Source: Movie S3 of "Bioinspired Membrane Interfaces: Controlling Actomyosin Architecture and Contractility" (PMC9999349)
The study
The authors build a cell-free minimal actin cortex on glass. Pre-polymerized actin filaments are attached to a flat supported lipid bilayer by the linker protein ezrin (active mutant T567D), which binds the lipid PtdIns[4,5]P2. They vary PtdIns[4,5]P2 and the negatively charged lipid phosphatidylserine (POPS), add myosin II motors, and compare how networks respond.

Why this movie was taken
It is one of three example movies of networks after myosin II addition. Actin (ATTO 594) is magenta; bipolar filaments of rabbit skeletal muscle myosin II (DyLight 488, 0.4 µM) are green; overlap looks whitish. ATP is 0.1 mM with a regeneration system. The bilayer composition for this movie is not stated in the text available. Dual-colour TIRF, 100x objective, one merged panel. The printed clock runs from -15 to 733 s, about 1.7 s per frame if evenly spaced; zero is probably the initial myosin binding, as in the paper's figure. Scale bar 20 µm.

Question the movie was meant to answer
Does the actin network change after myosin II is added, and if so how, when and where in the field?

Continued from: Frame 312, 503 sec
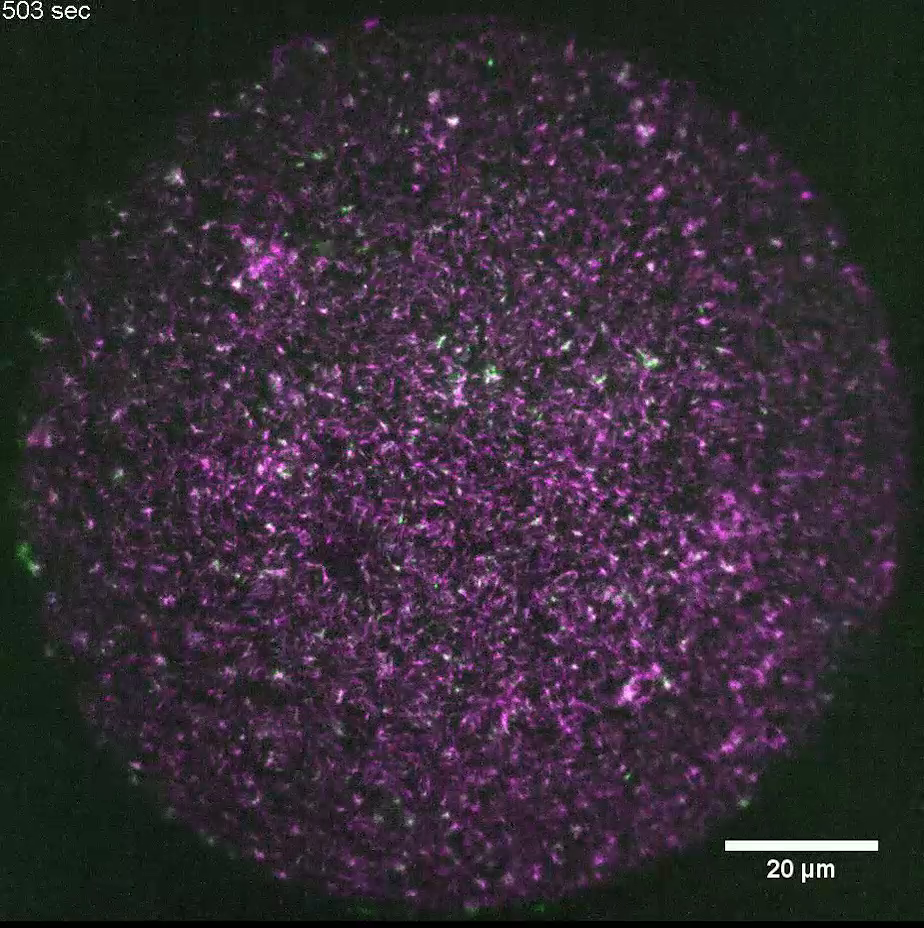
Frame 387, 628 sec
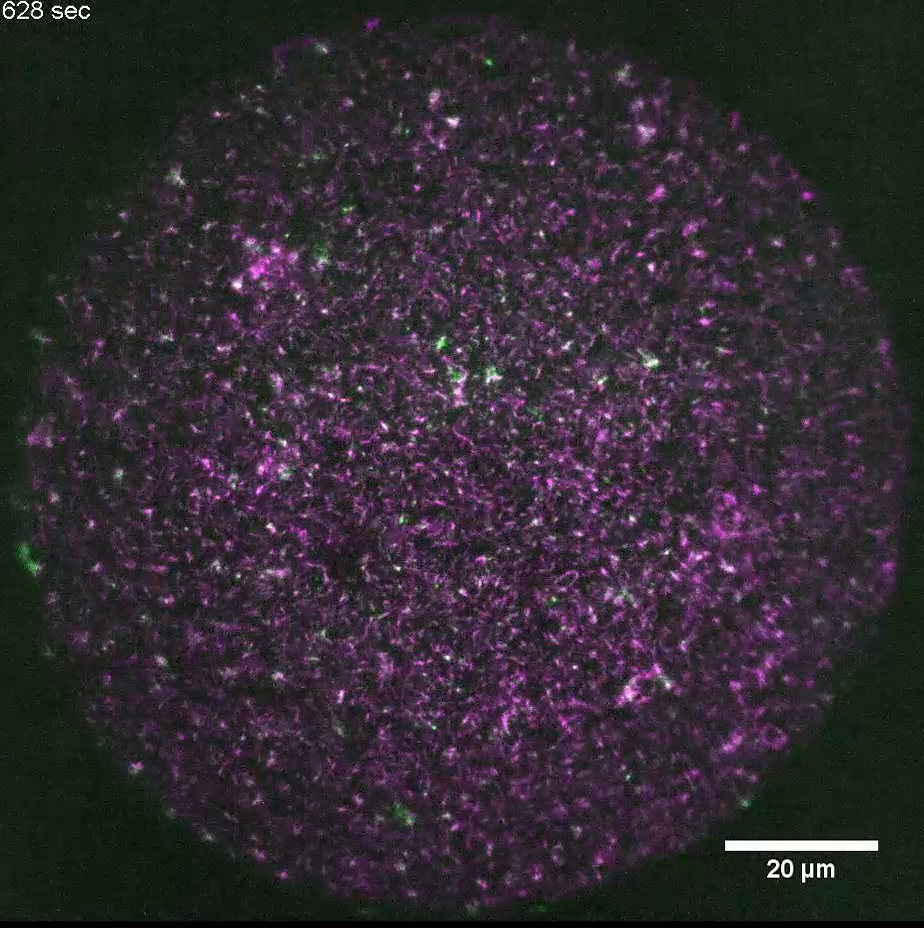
The cortex is still thinning and creeping locally, while myosin keeps accumulating at a few sites. Since 503 s a diffuse motor cluster has brightened near the bottom of the network, and another, beside the upper-left dense patch, has grown from about 540 s on. Both gain much myosin but no comparable actin, so they are probably motors or small aggregates newly landed from solution rather than products of contraction. Loading therefore continues slowly, without producing stronger contraction.

Near the lower-right edge, an actin bundle that was an open U at 503 s has closed into a ring about 3 µm across by about 540 s and keeps that shape. Myosin may be bending filaments between ezrin anchors, as seen in other reconstituted networks, though a fading background could also make a weak segment easier to see. The ring in the right-hand patch is not new; it keeps its place. The older curled bundle keeps its open shape.

The central actin is dimmer and more broken up, yet foci stay in place and nothing measurable moves in the last 13 s. Force evidently remains confined to short distances.

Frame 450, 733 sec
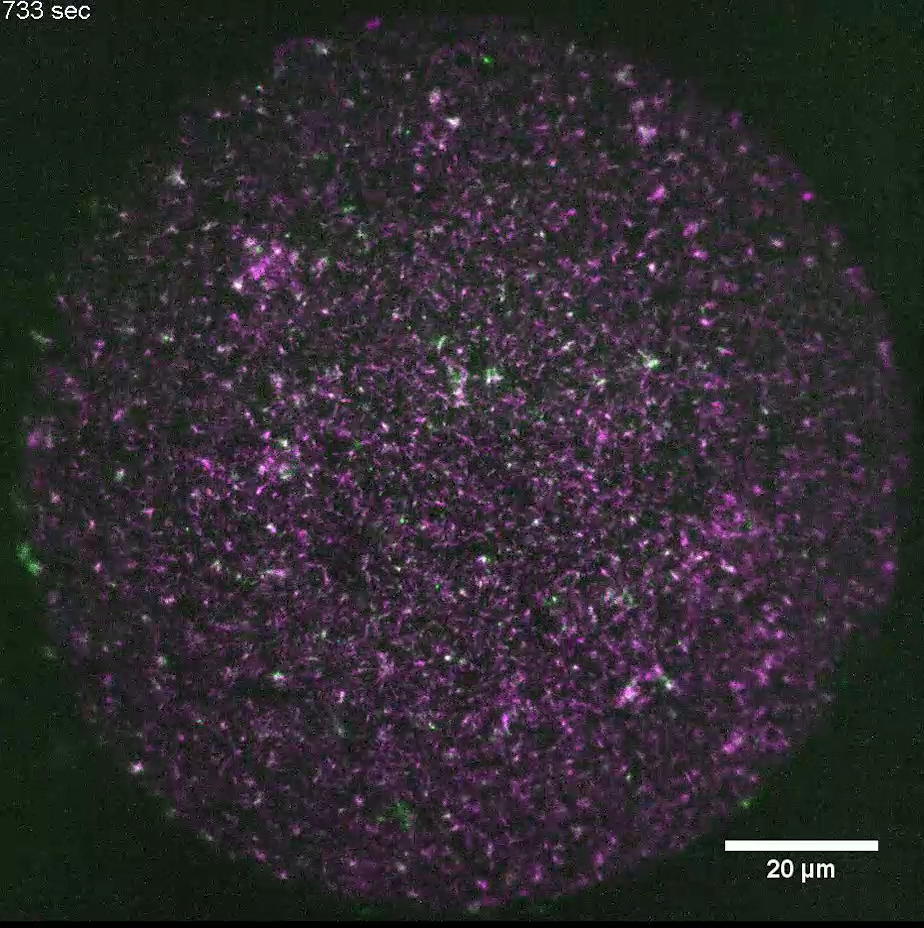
The cortex ends the movie nearly arrested: the same foci, the upper-left patch and the myosin clusters above the centre hold position, and nothing measurable moves in the last 13 s. The central actin is fainter and more speckled. The dimming is strongest in the brightly lit centre, as bleaching would give, so bleaching probably explains much of it, alongside some filament loss.

Motors still exchange or rearrange at single sites. A compact actin–myosin spot below the centre brightens at about 700 s, mainly in myosin, and stays bright, while the myosin beside the upper-left patch has faded, so that cluster was probably only loosely held. The cluster near the bottom persists. The actin ring near the lower-right edge is still recognisable and the one in the right-hand patch is fainter but in place, so these bent bundles are stable for minutes.

Overall, myosin does change this network, mostly in the first minute or two after its arrival, by breaking up long bundles and gathering actin into scattered foci. Contraction across the field never develops, probably because anchoring and poor connectivity keep force local.

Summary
This minimal cortex ties actin filaments to a fluid bilayer through ezrin and PtdIns[4,5]P2, and myosin II filaments pull wherever they bridge actin of differing polarity. From -15 to -9 s the network is unloaded: short filaments and thin bundles with denser patches stay in place. Myosin signal begins to rise across the field at -7 s, first as a haze, with clear puncta by -2 s. Actin changes fastest in the first minute. By 125 s long bundles have given way to short pieces and about three times as many compact foci, a micrometre or two across, many carrying motors. One dense patch has curled into a hook. The motors probably slide filaments together while ezrin links slip or release. Severing is possible but not shown.

Remodelling then slows. By 503 s the central mesh has broken into separate specks, and by 733 s the network is nearly arrested. The kymograph supports this: along one central line the fine structure changes mainly early, then most features run as nearly straight tracks for minutes, without converging. Anchoring and lost connectivity probably keep force local. Gradual actin dimming, strongest in the brightly lit centre, is probably mostly bleaching with some filament loss.

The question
Yes, the network changes, and the movie answers this partly. Comparing -5 with 125 s shows bundles replaced by scattered foci, the largest change seen. Comparing 125, 503 and 733 s shows slower coarsening in place. Foci appear across the field, most distinctly in the sparser outer network, while the centre keeps a finer mesh longer. Dense patches tighten or curl where they are, and no field-wide contraction or flow toward the centre is detectable. The paper's other two movies also receive myosin. One gathers actin into foci across the whole field; the other keeps a more continuous network with few foci while myosin accumulates. Response therefore varies between preparations. The cause is less certain: none of the three lacks motors, bleaching obscures actin loss, and the bilayer composition is not stated, so anchoring strength cannot be linked to the outcome.

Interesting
Remodelling at 0.1 mM ATP is itself notable. In a biotin-anchored minimal cortex, muscle myosin rearranged actin at 0.1–1 µM ATP but not at 10–100 µM (PMC3545444). Ezrin's anchoring, motor density or local ATP loss could explain the difference. Repeating this movie across ATP levels, with sparse labelled filaments to count breaks, would test it.

Some sites change abruptly. A bright myosin focus above the centre splits and shifts within about 5 s near 130 s, and the myosin at the tip of the curled hook brightens in about 25 s near 450 s. A link failing, a filament snapping or motors landing could each do this. Confidence is moderate, because video compression can sharpen steps. Raw data with labelled ezrin would help.

The round actin-free spot right of centre, about 3 µm wide, is closed by actin: filaments gather along its rim, then bow across it between about 60 and 90 s. This favours motors moving filaments over a bilayer defect rather than a bubble simply leaving, though a defect that heals is possible. A lipid dye would distinguish them.

Some myosin clusters, such as those near the bottom and beside the upper-left patch, gain motors without comparable actin. They may be aggregates or motors bound to lipid or glass, which would not contribute to contraction. The one at the left edge lies at the border of the actin-bearing field, where actin cannot be judged. Actin-free bilayers with and without POPS would test this.

